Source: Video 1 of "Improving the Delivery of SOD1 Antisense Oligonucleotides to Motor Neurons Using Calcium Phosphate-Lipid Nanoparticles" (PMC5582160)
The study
The authors make calcium phosphate-lipid nanoparticles intended to carry antisense oligonucleotides against SOD1, a protein linked to ALS, to motor neurons. They characterise the particles, test them in cultured cells, and microinject them into living zebrafish larvae (4-6 days post fertilization).

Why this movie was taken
It belongs to the systemic delivery tests, in which 1-2 nL of nanoparticles was injected behind the eye or into the posterior cardinal vein of anaesthetised larvae mounted in agarose. The particles carry no oligonucleotide; their lipid coat contains lissamine rhodamine B (LissRdB-DSPE), which should be the red-orange signal. The text places the movie about 2 h after injection. It is a single panel with no printed clock or scale bar. The frame interval, microscope, exact injection route, dilution and fish line are not stated for this file; other fish in the study carried green reporters, and whether this one does is unknown.

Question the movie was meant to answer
Where is the nanoparticle fluorescence in the living larva after systemic injection, and how does it behave over time?

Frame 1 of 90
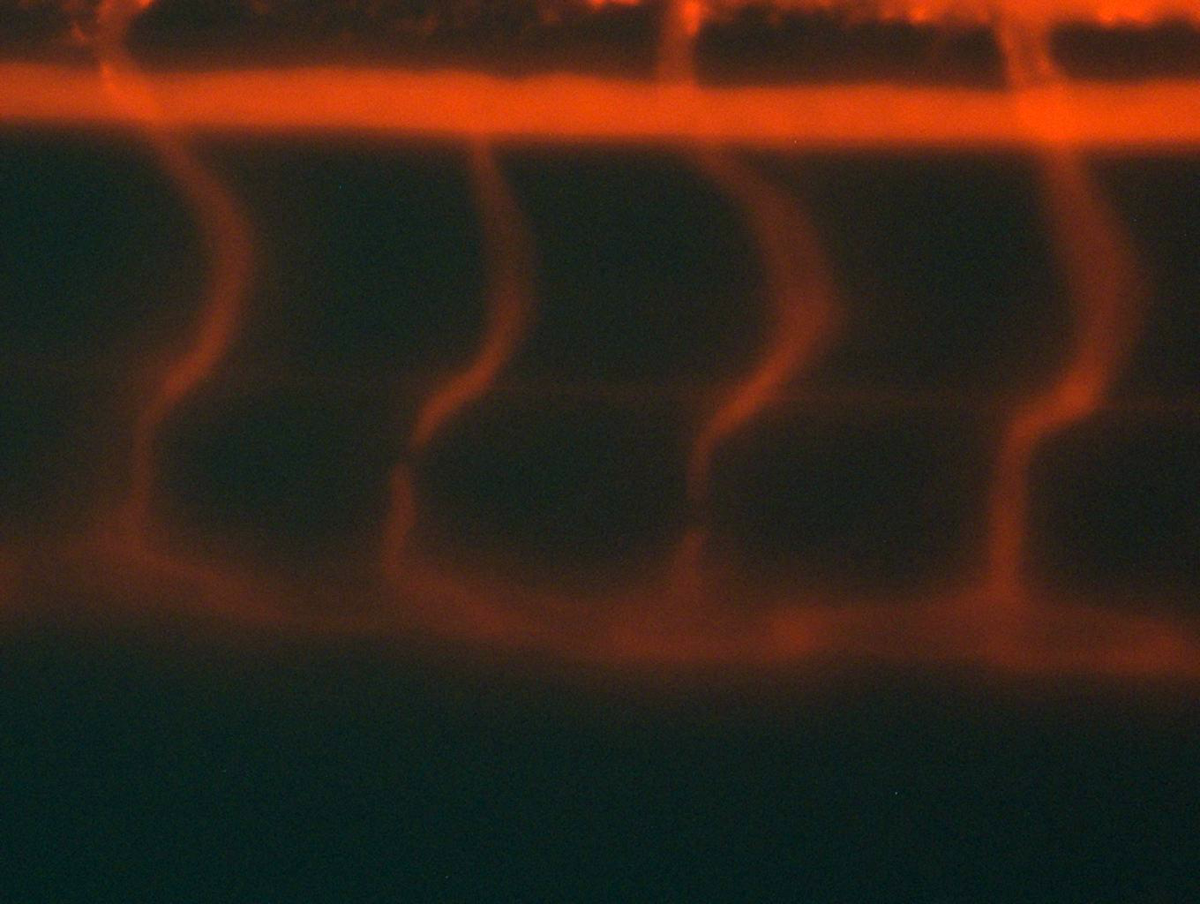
This is the trunk or tail circulation of a living zebrafish larva, apparently lying with its ventral side uppermost. The heart drives blood down the dorsal aorta, probably the straight, evenly bright vessel. Intersegmental vessels then carry it between the muscle segments to and from the dorsal longitudinal anastomotic vessel, the fainter, wavy tube along the back. Blood returns through the cardinal or caudal vein, probably the granular bright zone on the aorta's ventral side. One intersegmental vessel seems to end at the aorta, suggesting an artery, while three cross it toward the vein, suggesting veins; flow direction must confirm this.

The experiment asks whether rhodamine-lipid particles stay in plasma, stick to vessel walls, are captured by cells, or leak into tissue. About 2 h after injection, much of the label still fills the vessel lumens, while the muscle between them stays dark, so no gross leakage is evident. Short dark breaks in two intersegmental vessels are probably blood cells excluding labelled plasma, though local narrowing is possible. The clumped signal along the vein suggests capture; in other zebrafish work, scavenger endothelial cells and macrophages there take up nanoparticles. Rhodamine reports the lipid, not necessarily intact particles, and a single frame cannot show flow.

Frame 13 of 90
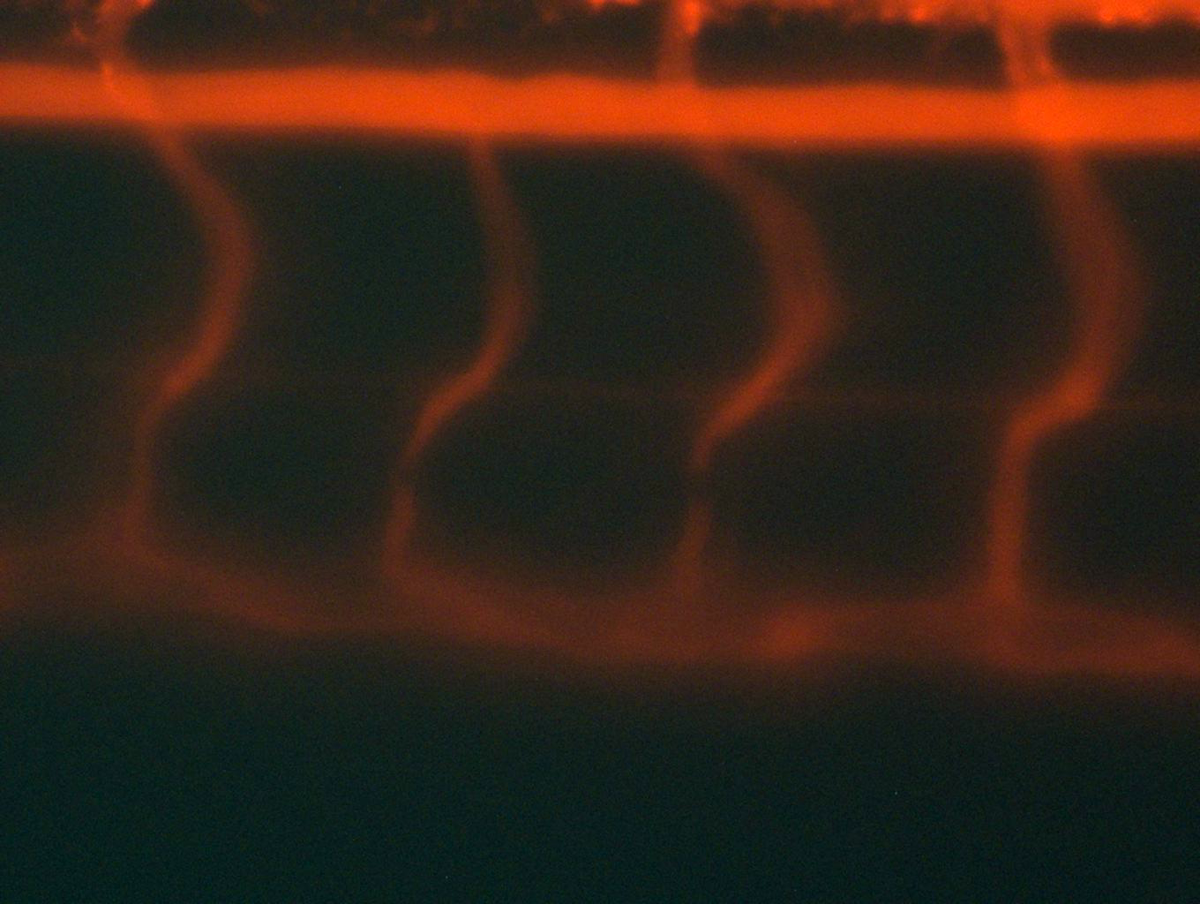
The larva's intersegmental vessels are carrying blood at very unequal rates. In the presumed vein on the artery's far side, one plasma-excluding gap appears near the dorsal anastomotic vessel, reaches the mid-trunk bend and fades ventrally, all within about four views. This is probably a blood cell draining ventrally, as a vein predicts. In the presumed vein between the artery and the widest vein, the gap stays put for about ten views and only then creeps ventrally, by less than its own length. A fainter shadow nearer the aorta stays put too, so blood in this whole vessel has almost stopped, probably because a cell fills the narrow lumen.

The presumed artery's break creeps away from the aorta by more than half its own length, over a stretch that labelled plasma filled at the start. It is therefore probably a slow cell rather than a fixed narrowing, and its direction fits an artery. In the dorsal anastomotic vessel, brighter and darker plasma drifts from the artery's side toward the widest vein.

Rhodamine-lipid label shows no visible net loss from the aorta or spread into muscle. The ventral clumps hold their positions, as expected for bound or captured label.

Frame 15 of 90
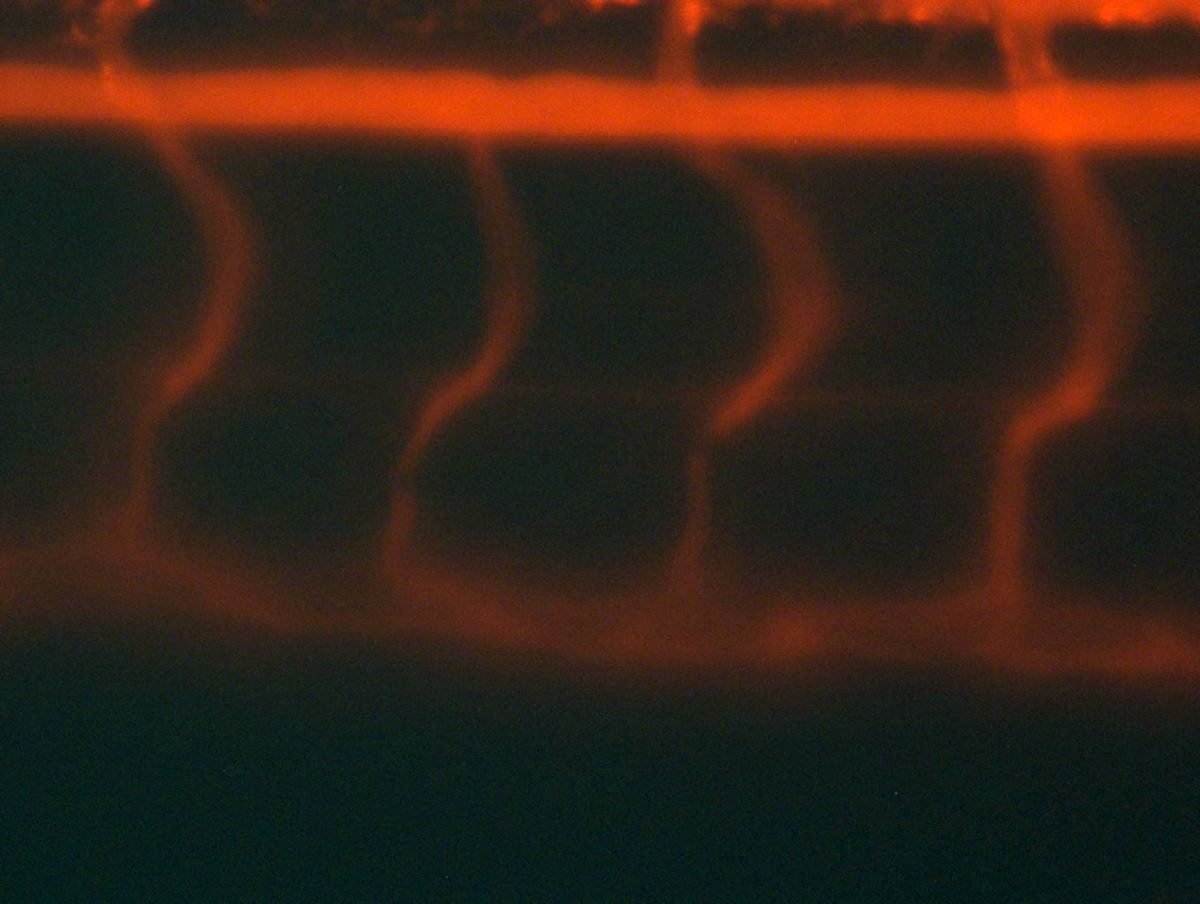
A blood cell in the presumed vein between the artery and the widest vein has probably started moving ventrally after its long hold. Its plasma-excluding break advances in each successive view, with the steps growing, until it reaches the mid-trunk bend, while rhodamine-labelled plasma refills the stretch it left. That direction is what venous drainage predicts. Steps that keep the same direction make a reversing pulsatile swing unlikely, and a travelling break is not a fixed narrowing.

In the neighbouring presumed artery the break now shifts at most slightly, so the cell that had been creeping dorsally has probably almost stalled.

The label distribution is otherwise unchanged: the plasma still carries the lipid dye, the clumps along the ventral vein hold their positions, and the muscle shows no new signal.

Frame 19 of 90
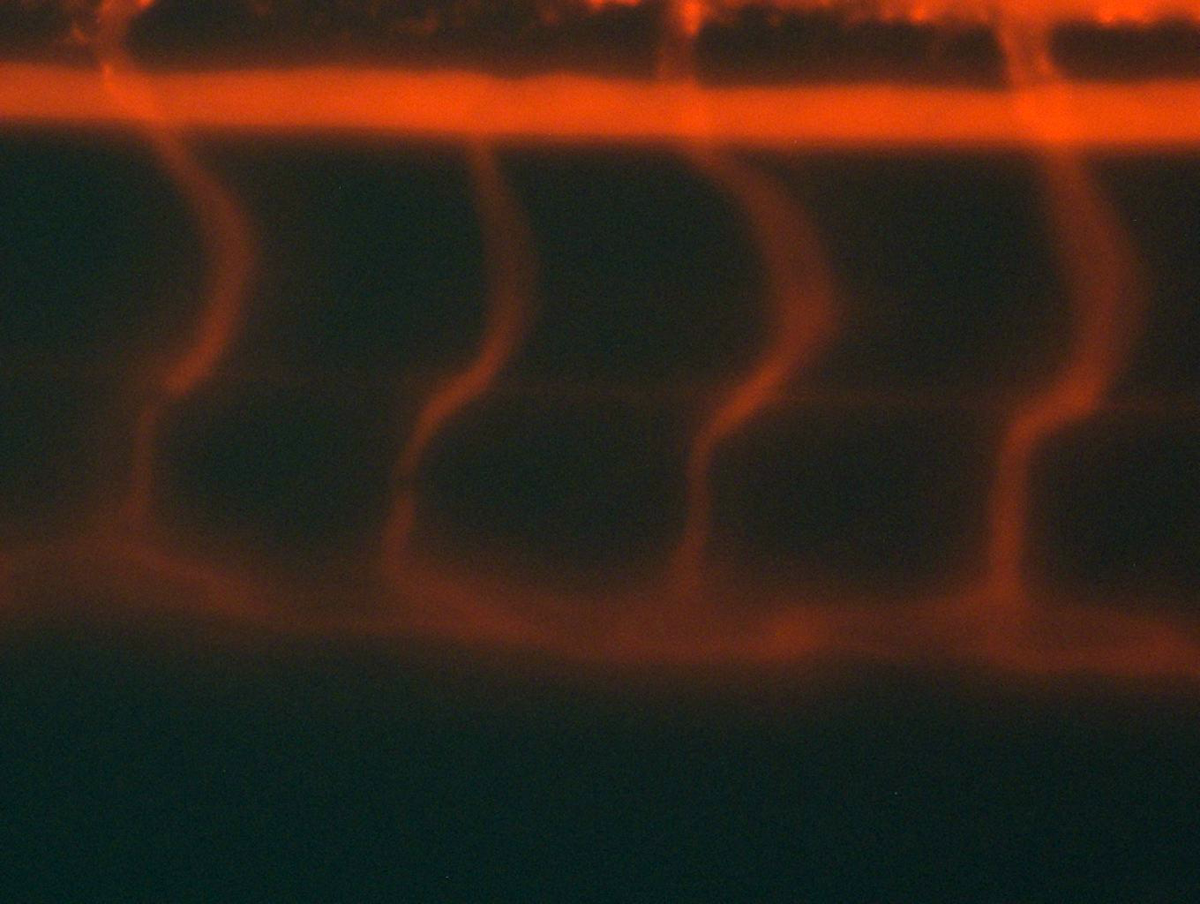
The presumed vein between the artery and the widest vein has carried its blood cell past the mid-trunk bend. The plasma-excluding gap moves through the bend and continues as a fading shadow into the wider ventral half, where plasma can surround the cell. The shadow near the aorta, still while this cell was held, shifts ventrally and disappears as well. Blood along the whole vessel has therefore begun to flow again, in the direction of venous drainage.

The presumed vein on the far side of the artery passes another cell: a dark break appears near the dorsal anastomotic vessel and advances in each view to just beyond its own bend. Both vessels therefore drain ventrally, as veins should.

In the presumed artery the break barely moves. It lies where labelled plasma filled the lumen at the start, so a lodged cell is likelier than a narrowing alone. Rhodamine-lipid label remains in plasma and in the stationary ventral clumps, with no visible leakage into muscle.

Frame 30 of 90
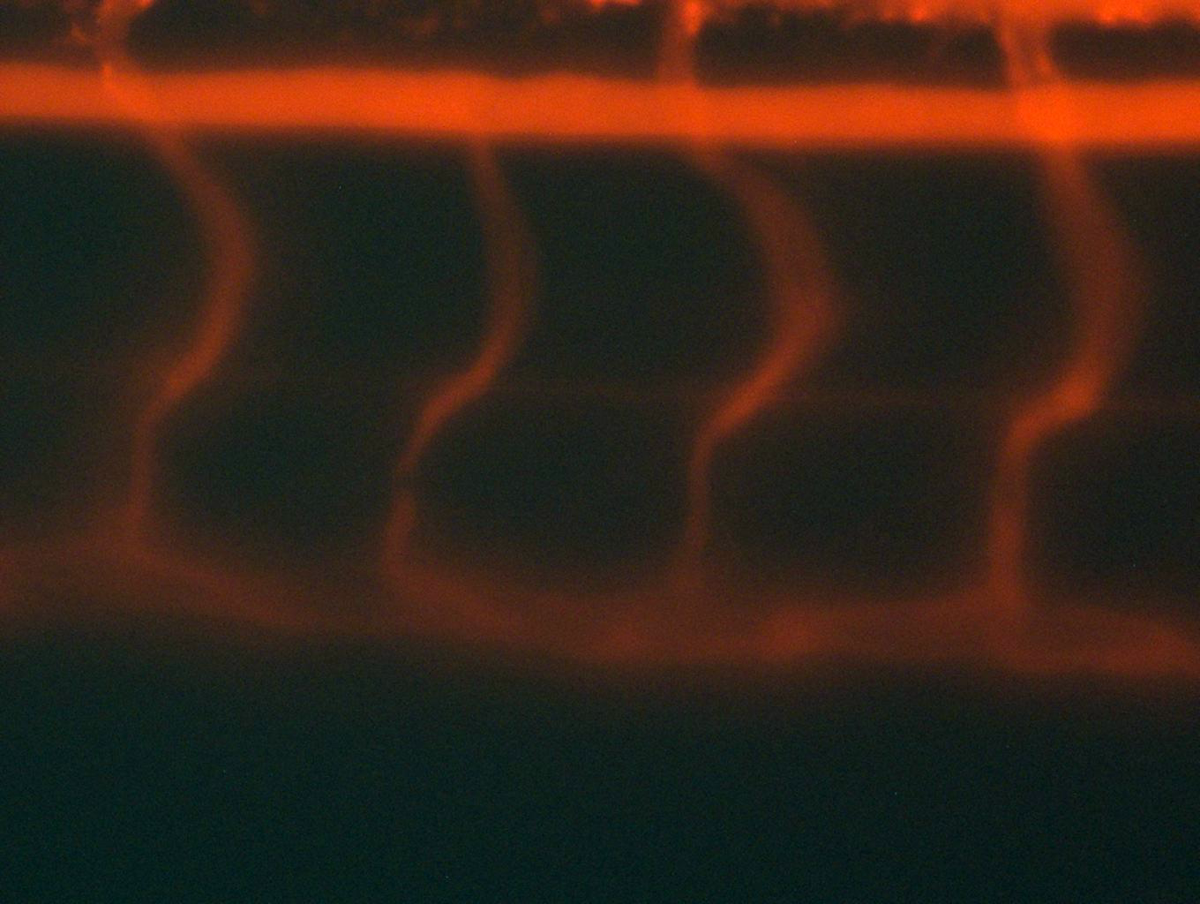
The presumed intersegmental veins keep draining blood cells, sometimes two close together. In the vein on the artery's far side, the gap at the mid-trunk bend slows while a second gap comes down behind it; both then clear within one view, and labelled plasma fills the dorsal half. The vein between the artery and the widest vein also passes two cells in quick succession. A gap forms in its narrow dorsal half, reaches the bend and lingers just beyond it as a faint shadow while a second gap closes up behind; by the next view the dorsal half is refilled. Cells that slow and clear together suggest that each one adds resistance to the whole column.

The presumed artery behaves differently: its break near the dorsal anastomotic vessel varies slightly in outline but stays put. A lodged cell fits best, and plasma on both sides does not prove flow past it.

The rhodamine-lipid label shows no clear loss from plasma or spread into muscle. One qualification to my "dark muscle": a faint, stationary line crosses mid-trunk, probably along the horizontal myoseptum. It could be a thin parachordal vessel or tissue autofluorescence, and it is not growing, so it is not evidence of leakage.

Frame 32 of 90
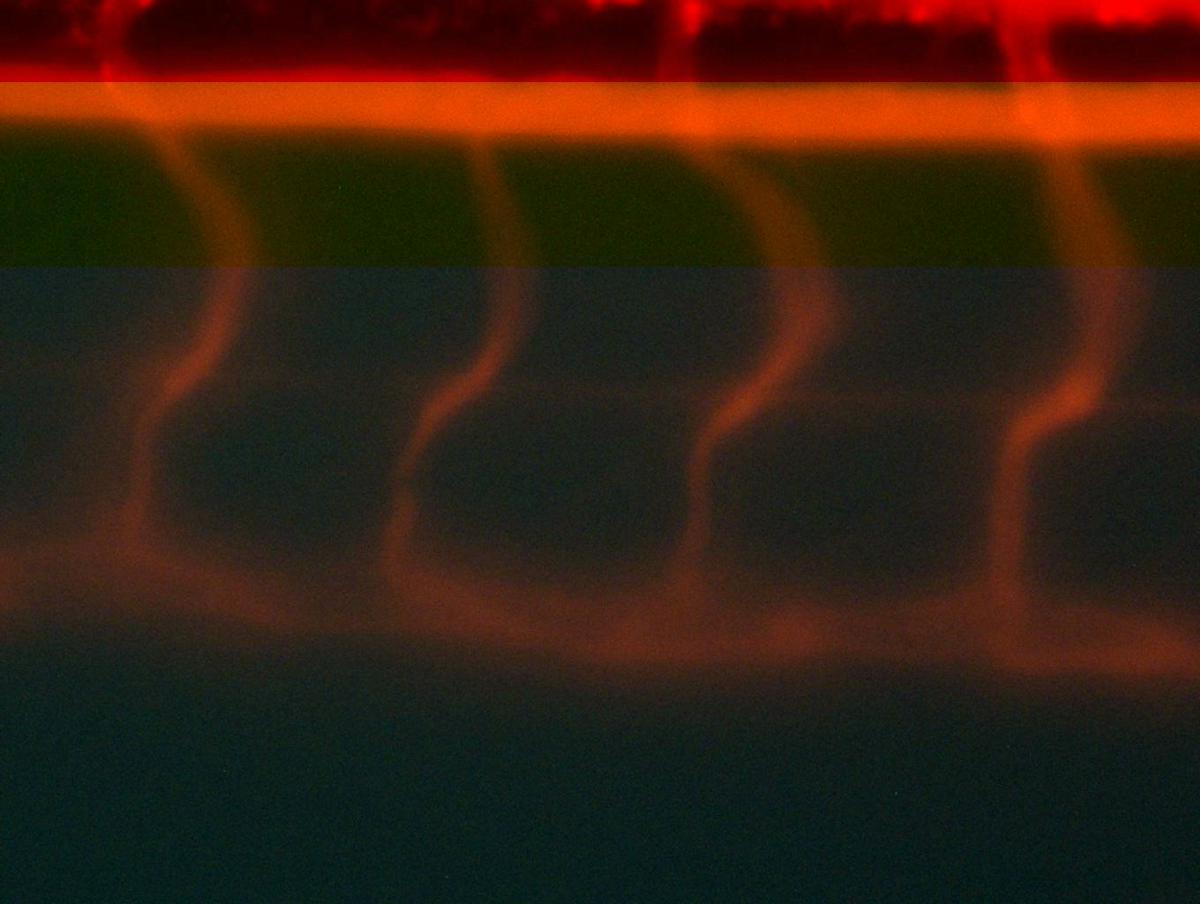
The larva's circulation is largely unchanged over these two frames, apart from one probable blood cell. In the presumed vein between the artery and the widest vein, a faint dim stretch moves from near the dorsal anastomotic vessel through the narrow dorsal half to just beyond the mid-trunk bend. It crosses in successive views, much faster than the cells that crept earlier. Rhodamine-lipid label still fills the aorta, intersegmental vessels and dorsal anastomotic vessel, and the clumps along the presumed ventral vein keep their places. The presumed artery's short break changes slightly in contrast but does not travel, as expected for a lodged cell.

The sudden tint over the ventral vein, the aorta and the adjacent muscle should not be read as particle uptake, leakage or a second reporter switching on: its straight edges cut across vessels and muscle alike, which points to a recording or decoding fault. Only the weaker camera channels drop out there; the channel carrying most of the rhodamine signal matches the neighbouring frames, so the label itself has not changed.

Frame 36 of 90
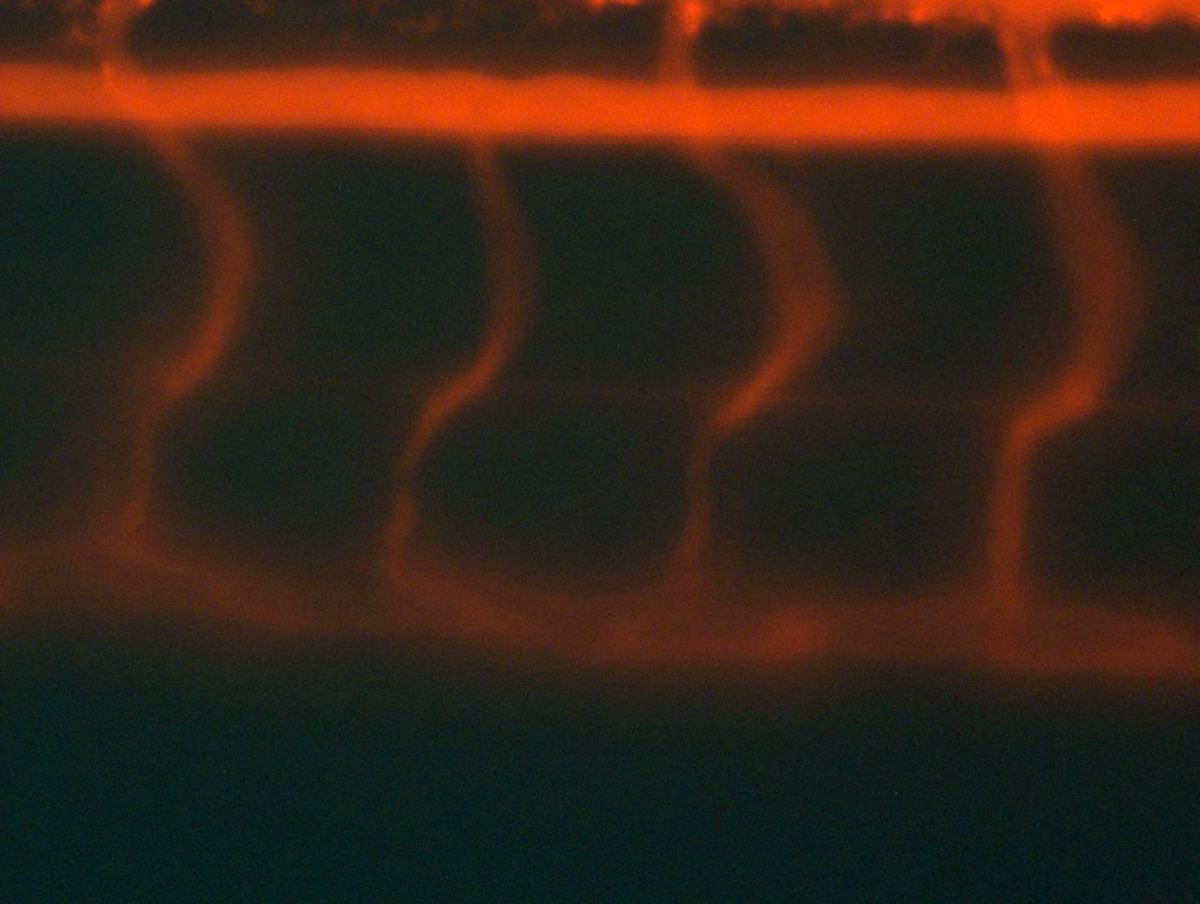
The presumed intersegmental vein between the artery and the widest vein is probably draining more blood cells. Its narrow dorsal half is interrupted near the dorsal anastomotic vessel, refills with labelled plasma, then is interrupted again. In the current frame the dim stretch lies just dorsal to the mid-trunk bend, while plasma nearer the anastomotic vessel is brighter again. That order fits a cell carried ventrally, as in the earlier passages.

The vein on the artery's far side supports this reading. A dim stretch near its bend moves on through the wider ventral half and reaches the aorta crossing within three views, as expected for a cell draining toward the ventral vein.

The presumed artery still has its short break near the anastomotic vessel. The break flickers in outline without travelling, so a lodged cell remains likely.

The banded tint is gone with all vessels unchanged, confirming a recording fault. Rhodamine-lipid label still fills the plasma, the ventral clumps stay put, and no new signal appears in muscle.

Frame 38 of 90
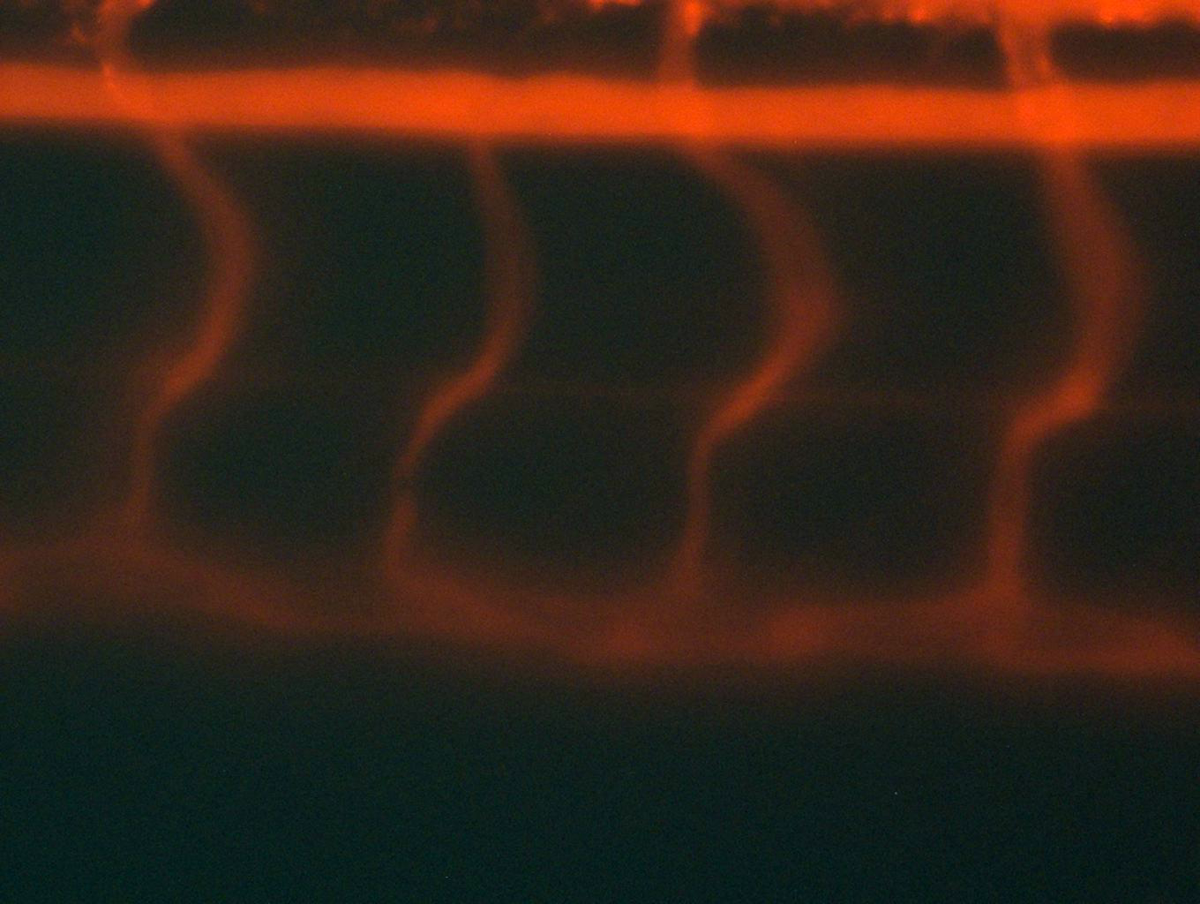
The presumed intersegmental vein between the artery and the widest vein has refilled with labelled plasma. The dim stretch just dorsal to its mid-trunk bend passes the bend and fades into a faint shadow in the ventral half, nearer the aorta in the next view. A weaker dimming behind it also clears, leaving the column unbroken from the anastomotic vessel through the bend. A blood cell has probably squeezed past the bend into the wider ventral half, where plasma can surround it and its shadow fades. The quick refilling argues against a fixed narrowing or a lasting plug at this bend.

The presumed artery's break near the anastomotic vessel still has not moved, so the contrast between a clearing vein and a persistent arterial interruption holds.

Rhodamine-lipid label otherwise stays where it was, in plasma and in the stationary ventral clumps, with no visible spread into muscle.

